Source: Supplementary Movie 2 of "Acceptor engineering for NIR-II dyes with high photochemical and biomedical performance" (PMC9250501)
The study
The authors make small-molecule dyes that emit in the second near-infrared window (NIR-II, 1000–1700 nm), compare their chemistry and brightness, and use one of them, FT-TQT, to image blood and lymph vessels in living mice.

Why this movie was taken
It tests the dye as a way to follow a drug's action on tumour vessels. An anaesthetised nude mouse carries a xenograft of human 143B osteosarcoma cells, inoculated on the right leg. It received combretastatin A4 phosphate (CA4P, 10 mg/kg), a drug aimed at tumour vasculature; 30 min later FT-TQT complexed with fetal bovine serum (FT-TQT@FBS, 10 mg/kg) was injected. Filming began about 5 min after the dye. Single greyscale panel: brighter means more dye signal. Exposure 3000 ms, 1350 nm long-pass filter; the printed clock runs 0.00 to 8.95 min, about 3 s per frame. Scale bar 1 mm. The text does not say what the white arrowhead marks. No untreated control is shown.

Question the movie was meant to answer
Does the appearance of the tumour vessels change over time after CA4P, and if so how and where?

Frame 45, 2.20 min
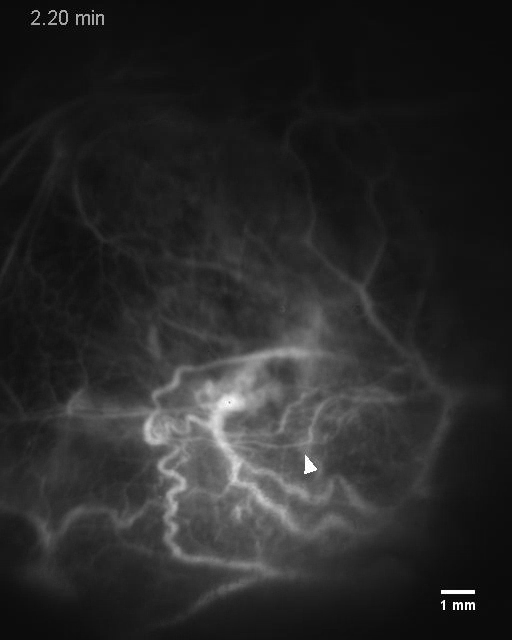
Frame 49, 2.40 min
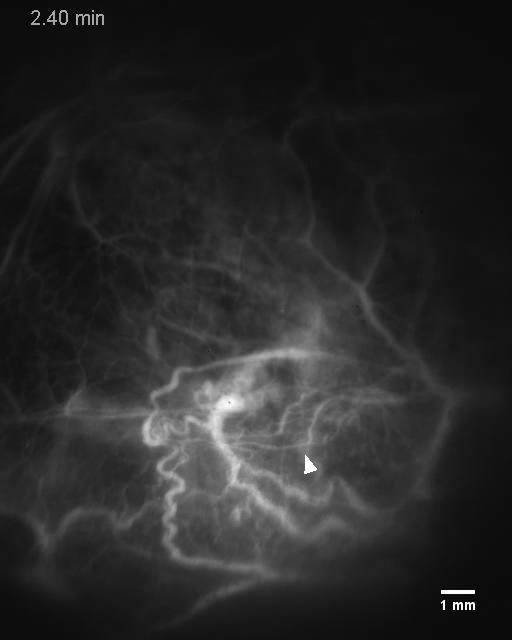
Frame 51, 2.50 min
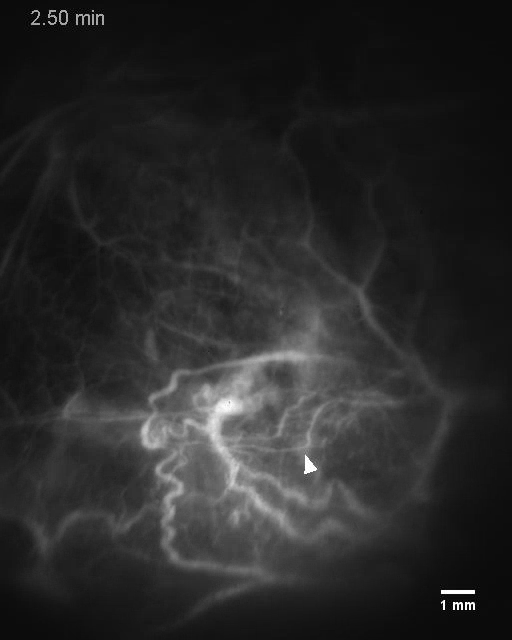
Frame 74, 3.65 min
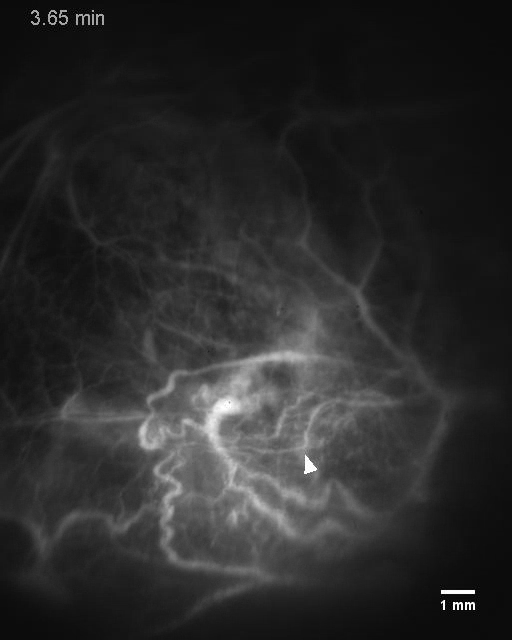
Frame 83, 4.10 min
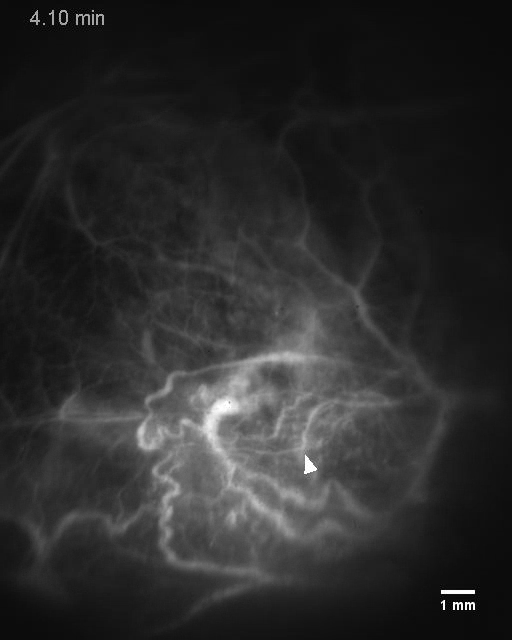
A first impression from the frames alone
The coil dims and then refills to near saturation, while the adjoining lower corkscrew never brightens. Seen: the coil and link lose signal from about 1.7 min, recover from about 5 min and are nearly saturated by 8.3 min. The lower corkscrew beside the coil stays filled but flat, so a sharp difference develops between neighbouring vessels. Inference: the two may not be joined in series but only overlap; or a constriction lies between them; or the coil is refilled backwards from the trunk through the link. A reversal of flow would account for loss followed by gain, which simple pooling or leakage does not. None of the notes considers reversal.

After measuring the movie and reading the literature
Coiled tumour vessel dims slightly, then brightens
In one drug-treated mouse, a coiled tumour vessel lost about a tenth of its dye signal and then brightened, in places to camera saturation, but the vessel below it dimmed as well and partly recovered, and the movie cannot show which way blood was flowing.

The decisive test, direction of blood flow in the link, cannot be run on this movie: exposures last 3 s and there is one projection of one animal. The reversal idea therefore stays untested.

What is seen is a knot of coiled vessel left of the tumour's bright trunk, joined to it in projection by a corkscrew link, with a second corkscrew running down beside it. Tissue slides during filming, so I tracked and stabilised the vessels. Coil and link do dim and rebrighten: 10 of 10 segments lose 7-19% and then gain 16-83% over their minimum. Link and inner coil end at or near saturation; most of the outer loop does not. Some of the dimming may come from vanishing overlying strands and from a brief tilt or focus event around frames 39-45.

The contrast with the neighbour is overstated. All 12 segments of the lower corkscrew dim, by 12-22%, and the 8 nearest the coil regain 13-55%; only the 4 farthest stay down. Mid and lower trunk and a branch show the same fall and rise. The sharp division is really a gradient.

Is this only haze from leaked dye? Tissue around the trunk brightens as a halo. But on a relative threshold vessels precede tissue at the same distance from the trunk in 15 of 18 segments, by a median of 15 frames, so coil and link gain signal of their own. The outer loop is less clear: its flank contrast does not rise.

Does the dye come back from the trunk? The order does not show it. The trunk saturates first, but the inner coil starts to rise before the link, and onset along coil and link is only weakly related to distance (rho 0.57, p 0.09). Six of eight sites elsewhere also end brighter, so a trunk-side source is not established. If the coil normally drains the trunk, no reversal is needed. Nor is loss followed by gain diagnostic: an untreated vessel in Movie 1 does it during dye passage.

The paper says only that vessels blurred and disappeared; Fig. 6c shows the coil without comment. Stagnation in drainage vessels is known for a combretastatin relative (PMC2394288), and reversal in draining veins for photodynamic shutdown (PMC2858664).

I favour slow local build-up of dye near the trunk (about 50%); haze, renewed supply or imaging changes, and reversal (about 12%) remain. Labelled red cells filmed fast in the link would settle it.

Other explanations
1. Retrograde refill from trunk through link after reversal (about 12%). For: trunk saturates before coil; proximal lower corkscrew follows. Against: no trunk-to-coil front (inner coil starts before link); starting direction unknown, so trunk-to-coil might be normal drainage. Needed test (red-cell direction) cannot be run.
2. Mainly haze or scatter from leaked dye (about 18%). For: tissue below the link goes 107 to 200 and gap 79 to 178; halo; outer-loop flank contrast does not gain. Against: vessel earlier than matched tissue in 15 of 18 segments.
3. Renewed or dye-richer supply, tilt, focus, or loss of overlapping strands (together about 20%). For: 6 of 8 distant sites also end brighter; transient at frames 39-45; strands in the coil vanish. Against: 2 distant sites fade; 4 of 12 lower-corkscrew segments do not regain; upper trunk does not dim.
4. Constriction or mere overlap between coil and lower corkscrew: untested, compatible with all the above. The strand between them becomes indistinct by about frame 86, but the proximal corkscrew later brightens.

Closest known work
Nearest: PMC2858664 (opened). Vascular-targeted photodynamic therapy, mouse ear tumours: arterial arrest, then reversed draining-vein flow in 100% of monitored cases, with dextran leakage. Same: acute shutdown; reversal as a possible cause of refilling. Differs: light therapy, flow measured.
PMC2394288 (opened). Combretastatin derivative AC7700, rats: host arterioles constrict, tumour vessels narrow, red cells stagnate in drainage vessels by 30 min, plasma volume there falls. Same: drug class, stasis. Differs, and partly against my reading: falling plasma volume should lower, not raise, a plasma dye.
PMC8125421 (opened). Review: reduced dye perfusion after CA4P, and individual-vessel shutdown with contrast leakage in window chambers; no reversal in the passages returned.
PMC7303175 (abstract only): CA4P and endothelial permeability.
Left as new: only the description of one coil that dims 7-19% and rebrightens after CA4P.

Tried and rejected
Drift as the cause: rejected, effect persists in tracked coordinates. Uniform exposure or illumination change: rejected, since sites change in opposite directions. Haze alone: rejected for coil and link, not for the outer loop. Travelling front along the link: looked for twice, not found (rho 0.49, same for path length and for plain distance; rho 0.57, p 0.09). My earlier statement that distant vessels fade: withdrawn, only 2 of 8 do. Constriction from link width: not accepted (overlap, saturation). Flow direction from texture: not attempted. Published CA4P flow reversal: seven searches, none found.

